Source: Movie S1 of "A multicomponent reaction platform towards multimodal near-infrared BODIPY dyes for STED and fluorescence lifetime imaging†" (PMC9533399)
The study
The authors make a library of near-infrared BODIPY dyes, screen them in macrophages, and test an optimised dye, NIRBD-62c, in live mouse osteoblasts (MC3T3-E1) by confocal, STED, ratiometric and fluorescence lifetime imaging, as a possible tool for following intracellular trafficking.

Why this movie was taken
It accompanies the lifetime imaging of live osteoblasts, which in the text were incubated with 100 nM NIRBD-62c; no inhibitor is indicated for this movie. The text describes pulsed 635 nm excitation, with lifetime shown from the 685 nm channel. Single panel. Colour gives the dye's fluorescence lifetime (τ), from 3 ns (blue) through green and yellow to 6 ns (red); colour is not a second marker. Dark areas have little signal. Scale bar 10 µm. No clock is printed and the frame interval is not given; whether the sequence is a time-lapse or a focus series is not stated.

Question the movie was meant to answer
How are the dye's signal and its lifetime distributed within live cells, and do they differ between regions or change during the sequence?

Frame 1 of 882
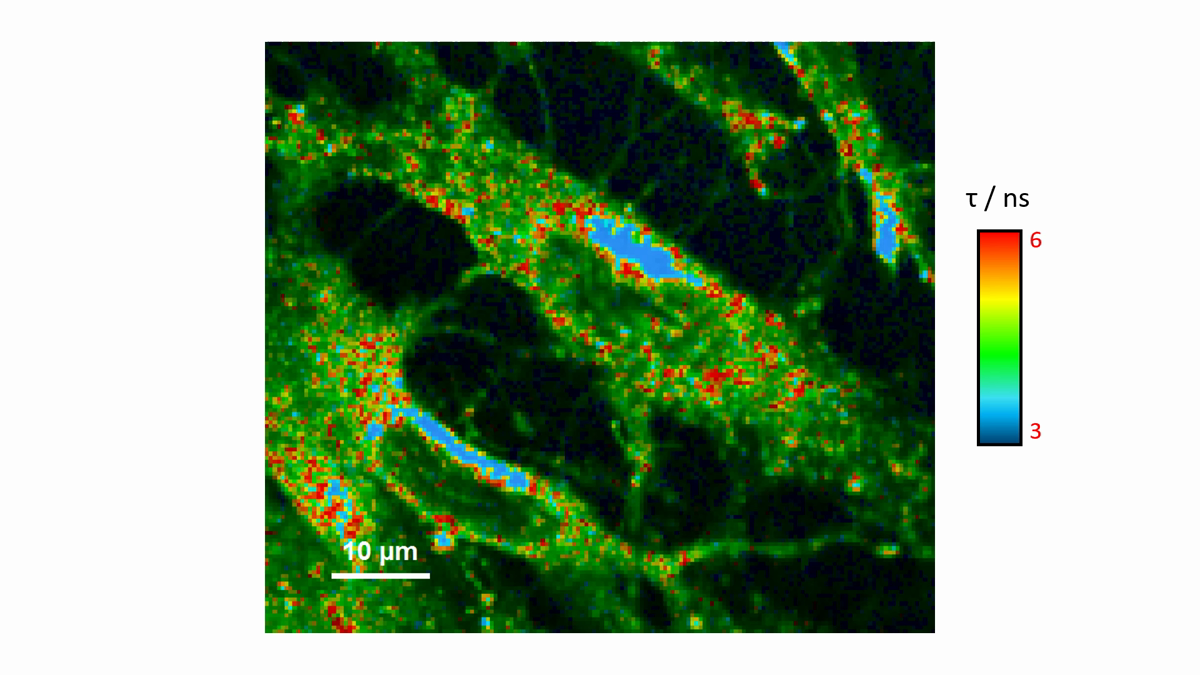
These are live MC3T3-E1 cells, a mouse osteoblast line. Osteoblasts secrete collagen-rich matrix, so they typically carry extensive ER, Golgi and vesicle traffic. NIRBD-62c is a small BODIPY dye that probably enters cells and partitions into membranes and lipid-rich compartments. Its lifetime, the mean time before an excited molecule emits, can shift with local polarity, viscosity or dye crowding, so the experiment asks whether regions of the cell differ in environment as well as in dye content.

At the start, the cells are already loaded. Spread, elongated bodies carry dye through their cytoplasm, and thin processes cross nearly dark gaps that are probably cell-free. Most cytoplasm reads about 4.1 ns. Specks near 6 ns sit mainly in the brighter cytoplasm, while moderately dim cytoplasm shows almost no scatter. Low photon counts alone would give the opposite, so the specks may mark dye-rich membranes, or the displayed value may partly depend on brightness. A dimmer oval in the central cell may be a nucleus that takes up little dye.

Beside that oval, and in two narrower cell regions, patches about 7 to 17 µm long read 3 ns or less. Much of their interior shows one flat value, as if clipped at the end of the scale. Packed dye could do this: BODIPY crowded in lipid bilayers self-quenches, from about 5.0 to 2.8 ns (PMC11427787). A different membrane environment or photon pile-up in the brightest pixels could look the same. Without an organelle marker, the compartment remains unidentified.

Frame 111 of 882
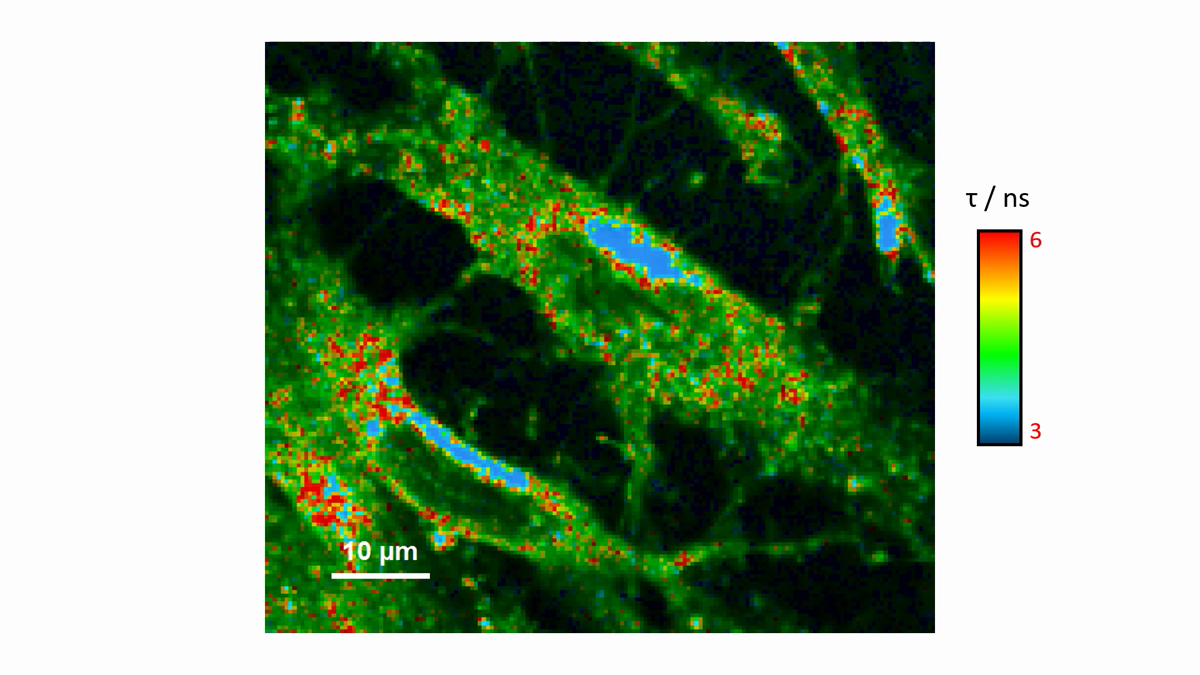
The osteoblasts keep the two largest short-lifetime compartments in place while one cell remodels its edge. The patch beside the probable nucleus and the long strip in the cell below barely change in area, while the patch in the narrow cell across the wide gap loses roughly a fifth. Persistence in one position points to a stable dye-rich structure, perhaps a perinuclear membrane store such as Golgi or endolysosomes, but does not rule out pile-up. The cells as a whole have begun to dim slightly, by about 5%.

Across the gap, the neighbouring cell's tip loses its fork: the side prong shortens and the end becomes blunter. Actin-driven protrusion and retraction could do this. Such local reshaping beside an almost unchanged central cell favours a time-lapse over a focus series. Fine processes in the gap also shift, and a small dye-bearing spot appears intermittently, possibly a vesicle or a process tip moving through focus.

The specks near 6 ns reshuffle between successive images, but they recur in the same bright cytoplasm, slightly more often than its brightness alone predicts. They are therefore not pure photon noise: part of the pattern follows dye-rich regions, and organelle motion could reshuffle the rest. I see no overall lifetime shift.

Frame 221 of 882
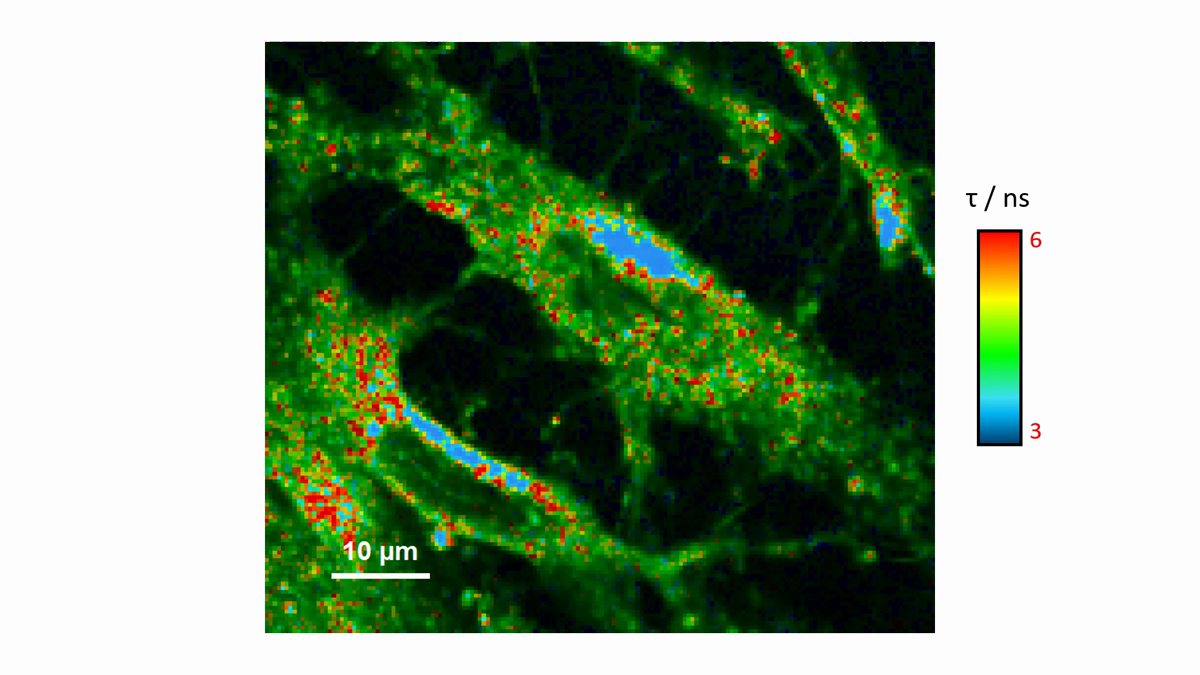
The neighbouring osteoblast's tip keeps remodelling, now from a blunt end into a thinner one with short prongs. The blunt mass first narrows, then fine branches appear on both sides and are still present at the end. This looks like a cell edge withdrawing its cytoplasm while some thin projections persist or regrow, probably through actin and changing adhesion. A small dye-bearing spot in the gap draws closer to the tip and seems to join one prong. It could be a swelling on a fine process being pulled in, or a vesicle, but the thread linking it is too faint to tell.

Under the central cell, a side twig on the downward process also disappears, so edge turnover is not confined to one cell.

The short-lifetime patches hold their positions, but their total area falls by about an eighth, with the narrow cell's patch again losing most for its size. Cells and thin processes dim together over the same period. The patches are therefore losing their margins during a general fall in signal, which could be bleaching, dye loss, a focus change or cells thinning at their edges. A brightness artefact at the margins would look the same.

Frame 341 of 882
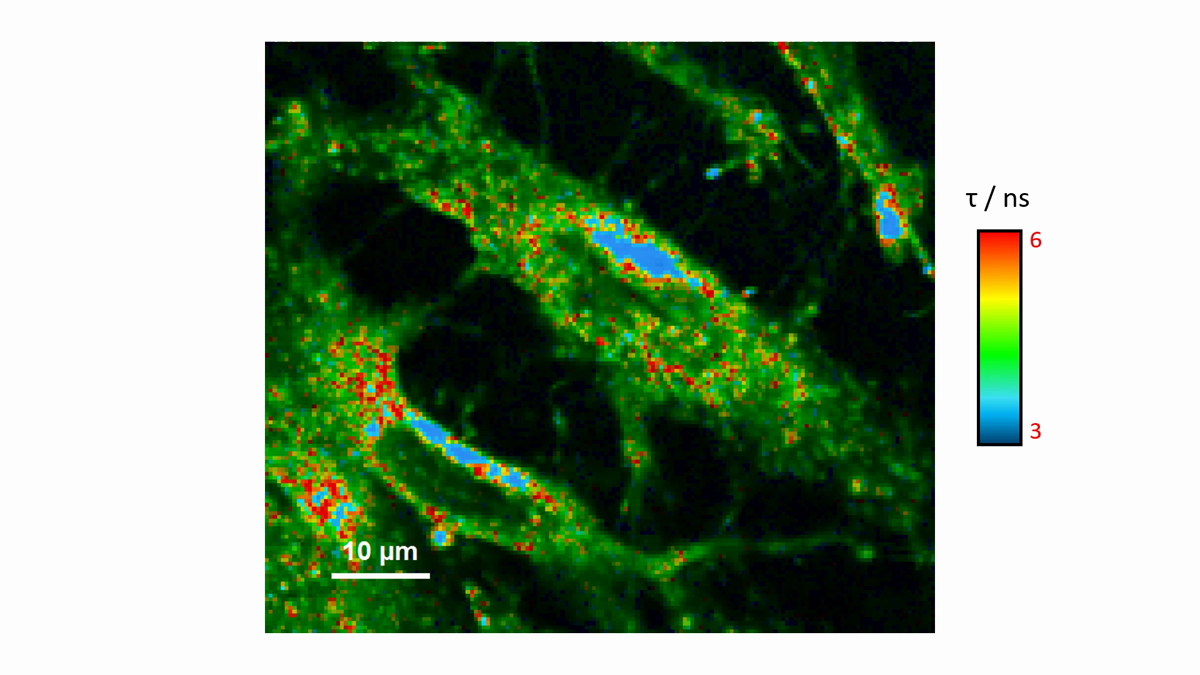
The neighbouring osteoblast pushes a side prong out from its retracting tip toward the central cell. The prong's small, dye-rich end moves outward by roughly 2 µm and stays joined to the tip by a thin link, as in an actin-supported protrusion or a retraction fibre with a swollen end. Its lifetime falls from long to short as it brightens, but it covers only a few pixels, so this is weak evidence for a change in membrane environment. In the gap below the central cell, another dye-bearing spot fades while its faint process remains, perhaps through vesicle movement or a focus change.

In the cells flanking the dark gaps beside the central cell, clusters of near-6 ns pixels stay in the same regions even though individual pixels flicker. Because these are also bright regions, they may differ in membrane environment, dye content or both.

The central patch stays in place but loses more than a tenth of its area at its margins, and the strip thins slightly. Pixels that leave a patch mostly become longer-lived, so short values give way to a long-lifetime rim without a smooth gradient. Thin processes and outer cytoplasm keep dimming while the central cell's body holds its brightness, so simple uniform bleaching does not fit.

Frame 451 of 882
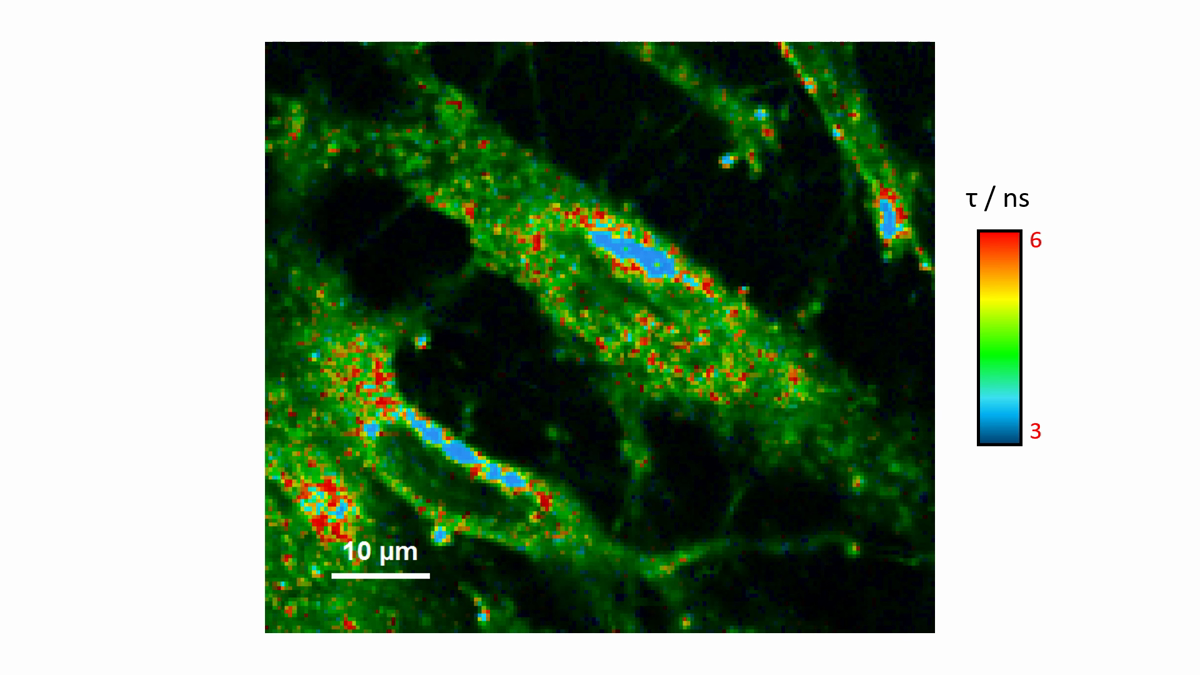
The neighbouring osteoblast pulls its dye-rich prong end back, reversing the extension described in the previous note. The spot moves about 2 µm toward the cell tip, then drifts slightly outward, while the link fades and partly returns. Actin-driven retraction of a swollen process end, or a vesicle sliding along it, could produce this. A finer projection on the tip's other side also fades. The spot's lifetime lengthens midway, while it is dimmer, and returns near 3 ns, but few pixels support that swing.

In the central cell, the perinuclear short-lifetime patch stays anchored but becomes more compact, losing about an eighth of its area as its ragged ends give way to longer-lifetime pixels. The narrow cell's patch shrinks more, by about a third, while the strip in the cell below barely changes. Membrane clusters may be tightening or moving slightly out of focus, or local dye may be falling; less pile-up in dimming pixels would look similar.

The dye signal is now clearly redistributing in the image. Outer cytoplasm and thin processes keep fading, yet the central cell's body does not, and its dim nuclear oval is filling in. The cell may be drawing in and thickening at its centre, or the focal plane may have moved away from the nuclear midplane.

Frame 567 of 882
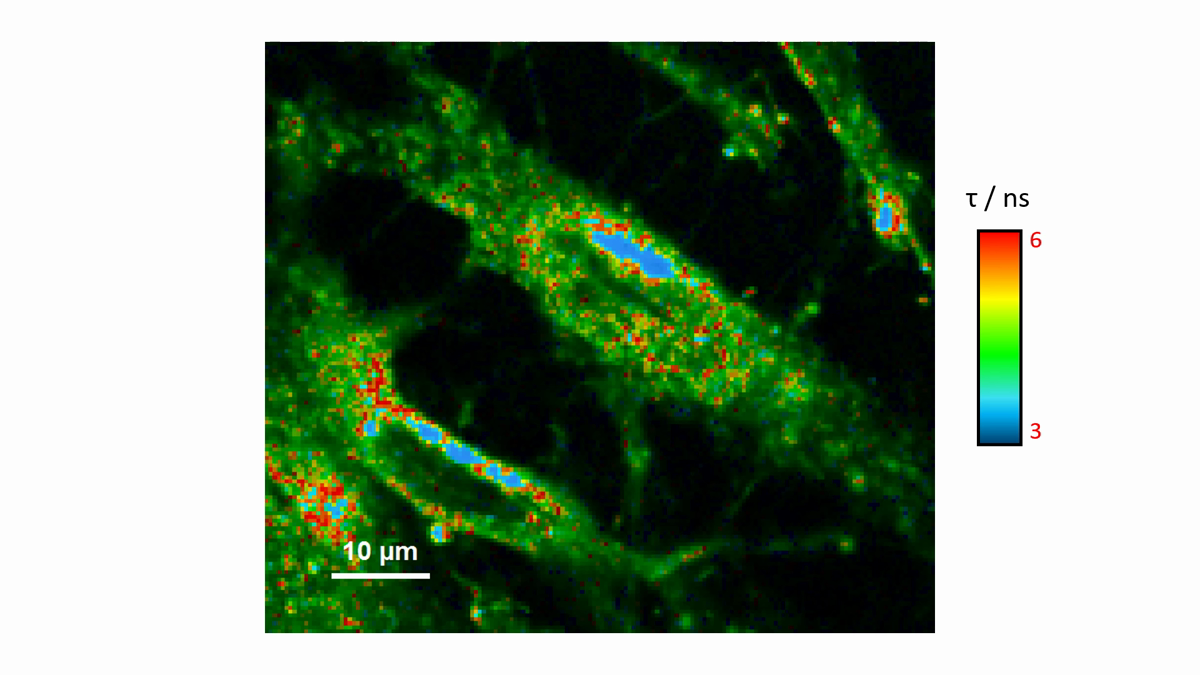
The gap beside the central osteoblast briefly holds a dye-rich body about 3 µm across, with a lifetime near 3 ns. It appears next to the cell edge without a visible thread and is gone in the next image; smaller or fainter spots come and go there later. A shed vesicle, bleb or floating dye particle passing through focus fits better than a process swelling, and uptake by the cell is not shown. Its short lifetime shows that such values are not unique to the perinuclear patches, so they may mark crowded dye or simply very bright pixels.

In the narrow cell across the wide gap, the short-lifetime patch shrinks from an elongated shape to a small, rounder one under 3 µm long. Its membrane cluster may be compacting or tilting out of focus. The central patch loses about another tenth of its area. The strip in the lower cell holds its position but breaks into a row of beads separated by longer-lifetime pixels, as a chain of separate organelles would when the dye between them dims. All three are therefore losing short-lifetime area, at different rates.

The neighbouring cell's forked tip splays into short prongs, continuing its edge turnover. Outer cytoplasm keeps fading around the central body.

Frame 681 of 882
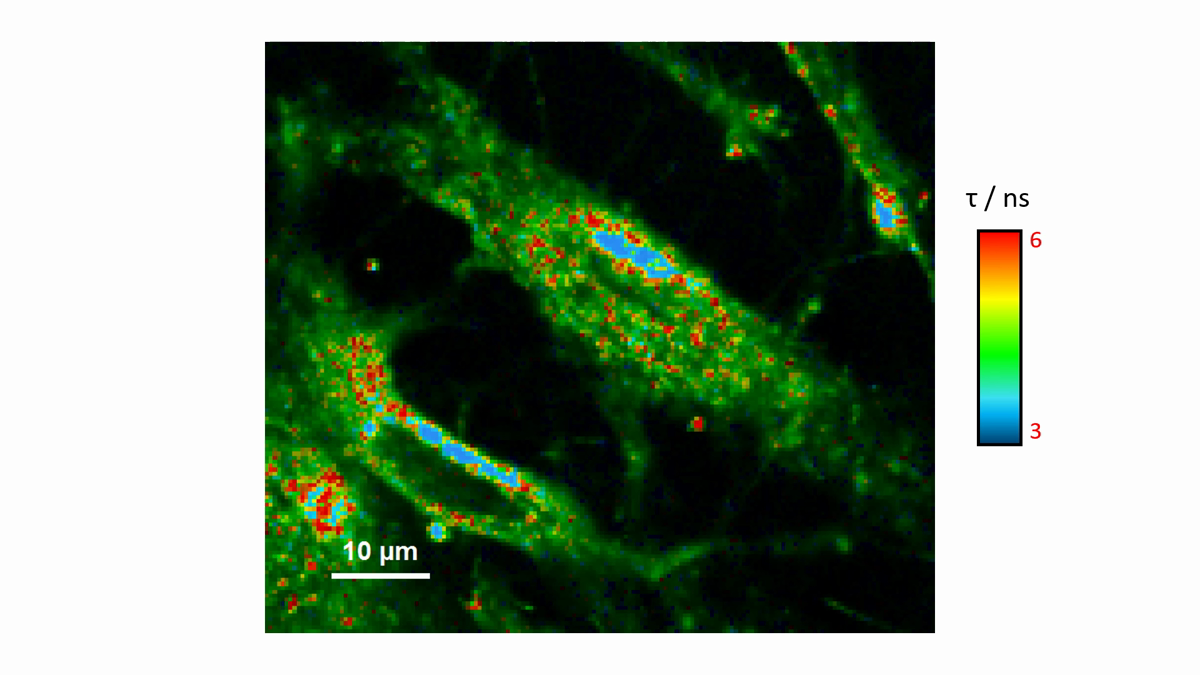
The narrow osteoblast sends a thin thread into the gap. It appears from the cell edge just beyond the short-lifetime patch, first pointing straight across the gap, and by the end curves toward the central cell's small edge prong. A fainter, nearly stationary process already runs between these two cells from a different part of the narrow cell, so the new thread is a separate structure. Its change of angle about a fixed base suits a free filopodium or a released retraction fibre; filopodia in other cells rotate and bend as their actin core twists (PMC8960877). Contact with the central cell is not proven.

Small dye-bearing bodies keep appearing in the gaps. One, about 2 µm across, lingers between the narrow and central cells over several images, wandering a few micrometres as it brightens and dims, like a free particle bobbing through focus. Late in the interval, a rounded body also appears on the central cell's upper edge and is gone in the next image. Some bodies read near 3 ns and others longer, mostly following their brightness.

The neighbour's tip briefly puts out a thin projection, then loses it. The central and narrow-cell patches stay near 3 ns but continue to shrink slowly as cells dim, so gradual loss of dye from these compartments, or from focus, remains possible.

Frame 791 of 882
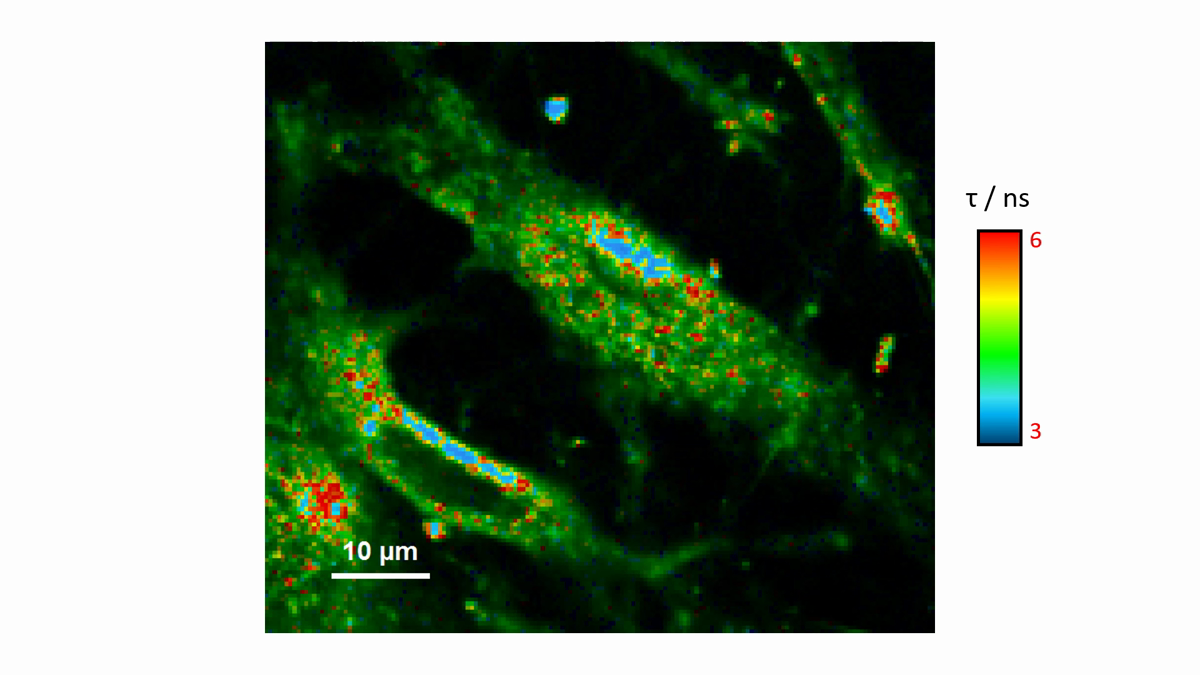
A dye-rich body moves along the central osteoblast's upper edge and out into the gap. It is about 3 µm across, with no visible stalk, and similar bodies in successive images lie farther along the edge and finally about 7 µm from the start. It dims almost to nothing twice on the way. A particle floating over the cell and bobbing through focus explains this best. A released vesicle or bleb is possible, but neither attachment nor detachment is seen.

Its lifetime tracks its brightness: near 3 ns when bright, mid-range when dim, and near 6 ns in between. The bright form has a longer-lifetime rim, like the perinuclear patches. This strengthens the case that signal level affects the lifetime, although simple pile-up would not explain the long values.

The narrow cell's thread first straightens to reach the central cell's edge prong, about 10 µm away, then swings round its base until it points away from that cell, and later leaves view. Any contact was therefore brief or only apparent. Elongated bodies also appear in other gaps, either rod-shaped objects or bodies stretched by motion during scanning.

The central patch loses about a fifth more of its area and its margin frays, while the beaded lower strip keeps its position.

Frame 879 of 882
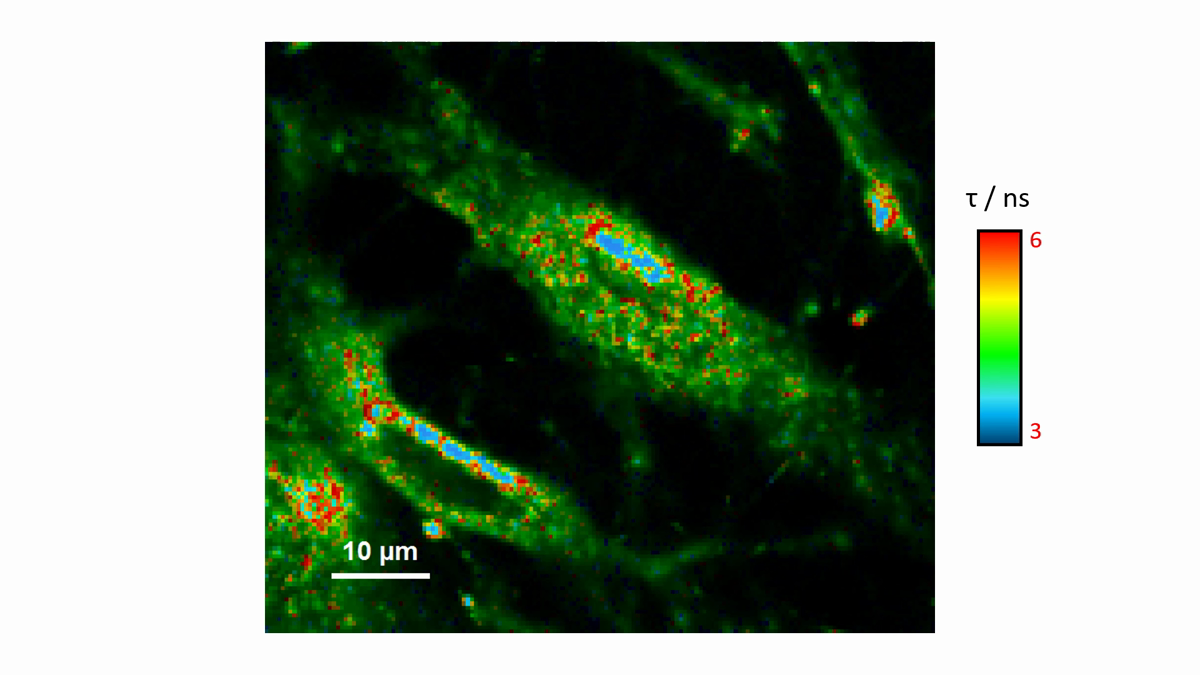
The clearest activity is outside the cells. A dye-bearing rod about 4 µm long and little more than 1 µm wide stays in the gap beyond the central osteoblast, drifts by a few micrometres and repeatedly changes tilt. It then looks dim and round, becomes a rod again, and ends small and compact. One particle tumbling freely, sometimes end-on, explains this best. Membrane debris is possible, and a bacterium cannot be excluded. Thin threads reappear beside the narrow cell near the end, one lying next to the rod, but no attachment is visible.

The rounded body that had drifted off the central cell is last seen as a dim blur back near the cell edge, then leaves view. Moving both away and back fits floating material better than directed release.

The neighbouring osteoblast's tip pulls in its side prongs and ends more compact, so edge turnover continues.

The perinuclear patch and lower strip remain near 3 ns, bordered by near-6 ns pixels, but the central patch has narrowed further and is breaking up. Typical cytoplasm still reads about 4.1 ns. Lifetime differs persistently between regions, and at a given brightness its spread is much as it was at the start, so there is no sign of a cell-wide change in dye environment. Whether the short values reflect dye environment, crowding or a brightness artefact remains unresolved.

